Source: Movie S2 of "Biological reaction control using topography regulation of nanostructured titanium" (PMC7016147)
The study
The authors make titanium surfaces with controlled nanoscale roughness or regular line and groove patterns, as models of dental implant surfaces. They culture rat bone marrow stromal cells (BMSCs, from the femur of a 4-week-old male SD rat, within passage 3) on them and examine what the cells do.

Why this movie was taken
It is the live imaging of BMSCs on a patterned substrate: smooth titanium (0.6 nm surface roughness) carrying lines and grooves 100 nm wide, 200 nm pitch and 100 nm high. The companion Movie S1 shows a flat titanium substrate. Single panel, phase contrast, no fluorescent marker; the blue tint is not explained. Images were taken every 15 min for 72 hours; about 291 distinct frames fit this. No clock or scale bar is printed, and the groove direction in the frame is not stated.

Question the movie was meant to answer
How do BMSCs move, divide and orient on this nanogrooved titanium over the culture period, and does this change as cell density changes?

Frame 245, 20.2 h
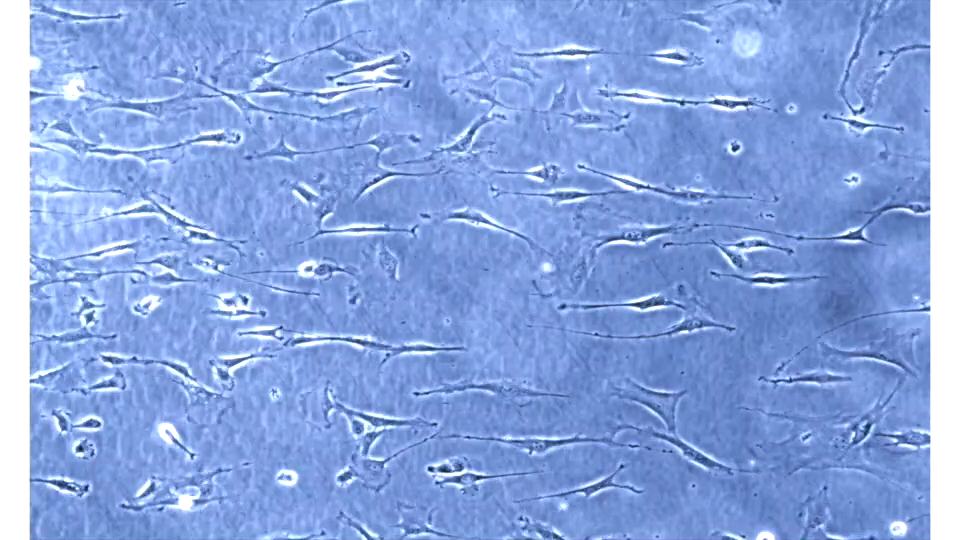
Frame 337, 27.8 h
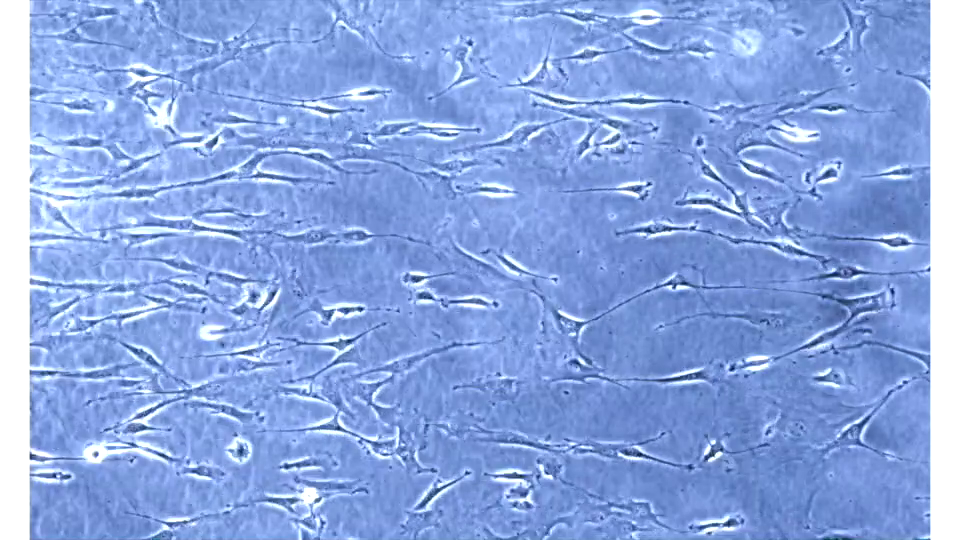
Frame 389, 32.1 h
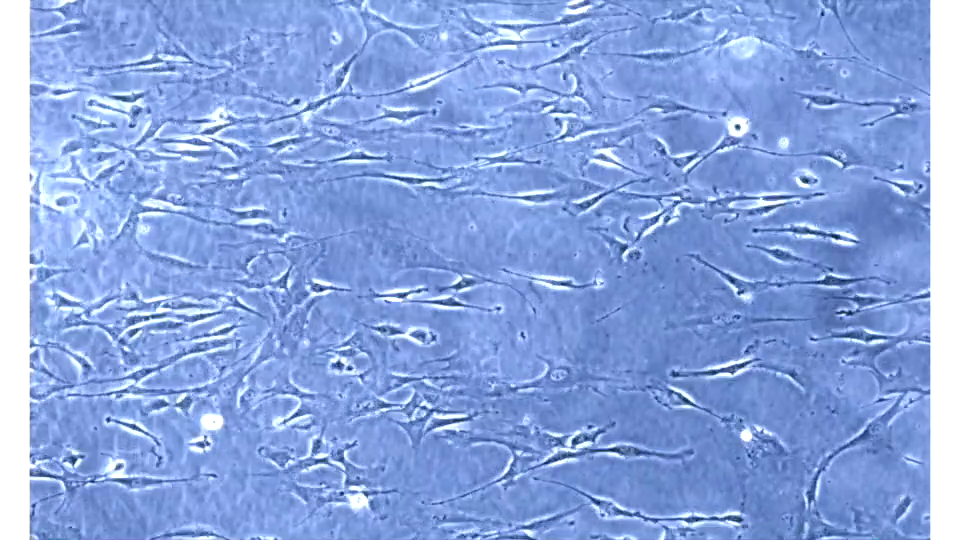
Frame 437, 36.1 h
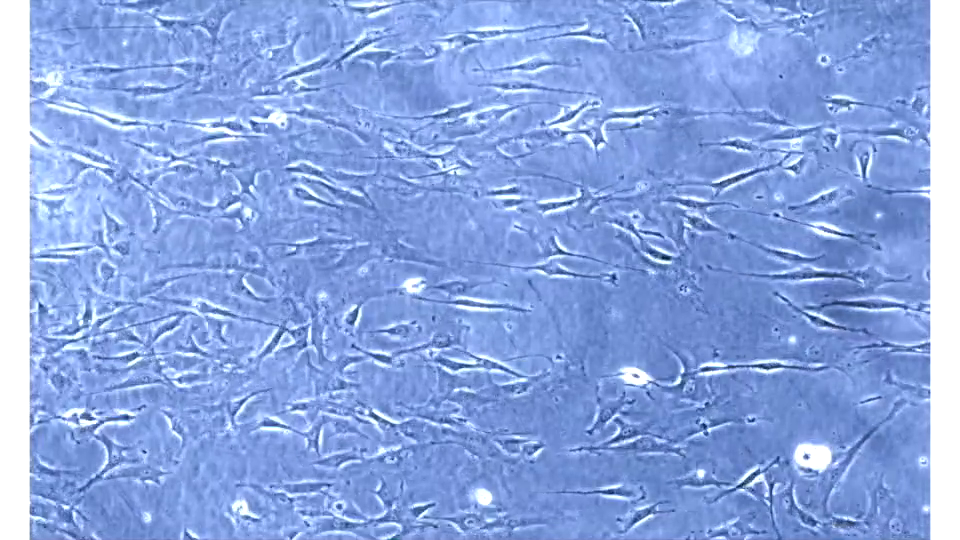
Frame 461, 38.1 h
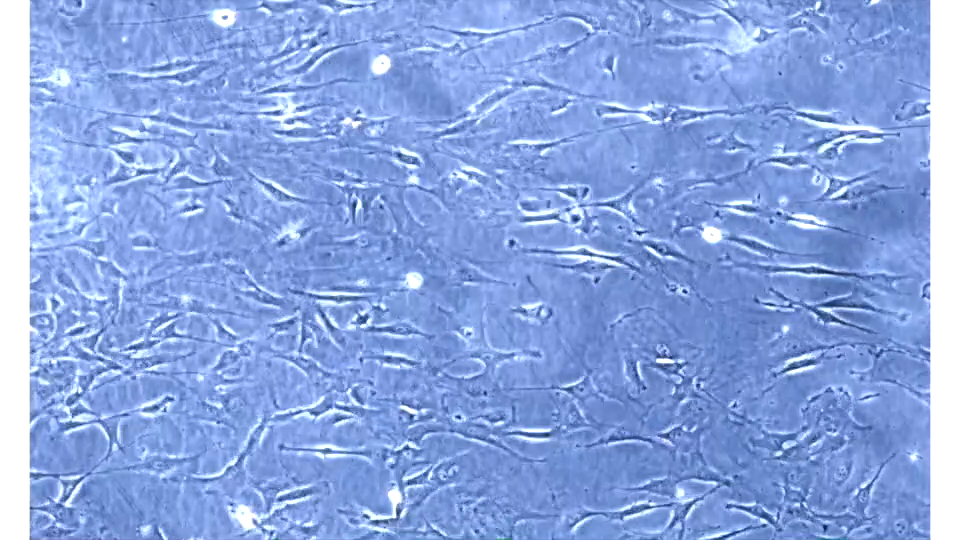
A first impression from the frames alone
Two separate bright bodies are carried the same way along the shared axis, suggesting net cell flow from the crowded left toward the sparser right. Seen: the lower-left body stays at one site until about 16 h while the titanium around it is sparse. It starts moving once spread cells reach it and advances steadily rightward, covering about a quarter of the field width by 32 h. A second bright point in the upper-left files also moves rightward from about 31 h at a roughly similar rate, judged by eye, then slows by 37-39 h. Fixed marks do not move. Inference: these look like dead or loosely attached bodies used as passive cargo. Grooves alone define an axis but no direction, so a common direction needs another cue, such as a density gradient. The notes saw one carried body; agreement between two suggests a population drift. With only two bodies, coincidence is possible.

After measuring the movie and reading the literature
Carried debris goes right, then comes back left
Two bright round bodies do drift rightward on the grooved titanium, but one of the two turns round at about 32.5 hours and goes back left, and the moving cell patches go left and right almost equally, so a one-way stream of cells is not supported.

The first reader saw two bright bodies move right on nanogrooved titanium and proposed a net flow of cells from the crowded left to the sparser right.

What could not be shown comes first. No test here proves that the bodies are stuck to cells: the touching cells were not tracked together with them, and the movement of patches near body 1 did not predict its steps (rho 0.05, n 63). Whether the bodies are dead, or inside cells, cannot be told from phase contrast.

The rightward travel is real in 2 of 2 bodies. Body 1 is still for 16 h, is touched by a cell at 15.5-16.5 h, and then moves 255 px, about 27% of the frame, by 32.5 h. Body 2 moves about 120 px right and stalls by 37-39 h. The substrate is steady at these times.

Just after the first reader's cut-off for body 1, it turns round. It is visible in every 15-min frame from x 366 to 237 px, 32.5-36 h, moving about twice as fast as it went out. Later its identity is less sure, but a similar-looking body continues left to about 60 px at 58-59 h. One of two proposed tracers therefore contradicts a steady one-way flow.

Moving cell patches point the same way: 50-55% rightward in 8 of 8 time bins, with no dependence on the density gradient in 374 boxes. The patch matcher recovered a known shift, and the gradient test was weakly positive on flat titanium, so neither is blind.

Several results lean against me. The small rightward mean is above zero in 5 of 8 bins; flat titanium leans left instead. Persistent bright tracks of 3 h or more were 28 right to 14 left, though not significant at 4 h and not independent. Around body 2 at 29-37 h, 66-70% of moving patches went right; around body 1 going out, 59%. Some kymograph bands look biased or converging. Short local streams remain possible.

The likeliest account, inferred, is that bodies ride on single cells which move both ways along a symmetric pattern. On flat titanium one body sat on a cell but moved little, so carrying there is not established.

The paper reports axial migration, not signed direction or carried bodies. Reversals on gratings (PMC12470623) and particle pick-up by crawling cells (PMC6364505) are known. What remains is one out-and-back example.

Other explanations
1) Sustained flow down a density gradient (first reader): about 4%. For: left column denser (0.46-0.58 textured area against 0.24-0.35 in the middle at 20-32 h); converging traces at y 200. Against: body 1 reverses; rho -0.03 (-0.15 to 0.08) with rightward fraction 0.56, 0.53, 0.55, 0.56 by gradient quartile. The same test gave rho 0.23 (0.08-0.38) on flat titanium, so it can detect a link. Density was textured area, not a cell count.
2) Short local streams carrying each body, first right and then (body 1) left: about 20%. For: the local boxes above. Against: body 1 null step correlation; return box not distinguishable from 0.5.
3) Weak whole-field rightward bias on grooves: present but small, one field, and the flat field has a bias of the other sign; cannot be assigned to grooves.
4) Persistent bodies prefer right: tracks >=3 h moving >=20 px, 28 right and 14 left (p 0.044); >=4 h, 16 and 9 (p 0.23); flat 47 and 44. Body 1 enters as several fragments, so tracks are not independent.
5) Stage drift: excluded. Medium flow: unlikely, since body 1 is fixed for 16 h and other marks do not move.
6) Identity swap: not the cause of the reversal to 36 h; possible later.

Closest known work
Nearest: PMC12470623 (opened): linear gratings give bidirectional migration with frequent reversals, in osteoblastic cells. Same: motion both ways along the axis. Differs: PDMS gratings with nanopillars, no carried body.
PMC6364505 (opened): Dictyostelium picks up microparticles that were stationary until touched and carries them. Same: onset on contact. Differs: amoebae, beads, no grooves.
PMC2995739 (opened): periodontal fibroblasts migrate parallel to nanogrooves; no cargo.
PMC10349065 (opened): bone marrow stromal cells take up dead cells; uptake, not transport.
PMC5666257 (opened): direction-blind groove alignment in neural cells; an electric field adds the sense.
PMC10709656 (opened): fibroblast groove migration; no cargo seen in the passages read.
Left as new: only one instance of a bright body going out and back along a nanogroove axis among stromal cells.

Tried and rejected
Automatic linking broke body 1 into pieces. A free peak tracker lost it after 31.5 h and my first seed for body 2 was wrong; both were re-tracked from anchors read off frames and refined to the local peak, so the late anchors rest on my eye. Step correlation of body 1 with neighbouring patches: null. Density gradient: null on grooves, weakly positive on flat. Track-direction count: significant at >=3 h, not at >=4 h. Patches moving more than 20 px per step are missed by the matcher. Not run: co-tracking of each body with its touching cell, per-cell reversal counts. Registration shifts of 2-3 px in y after frame 541 were not followed up; they fall after the events judged here.

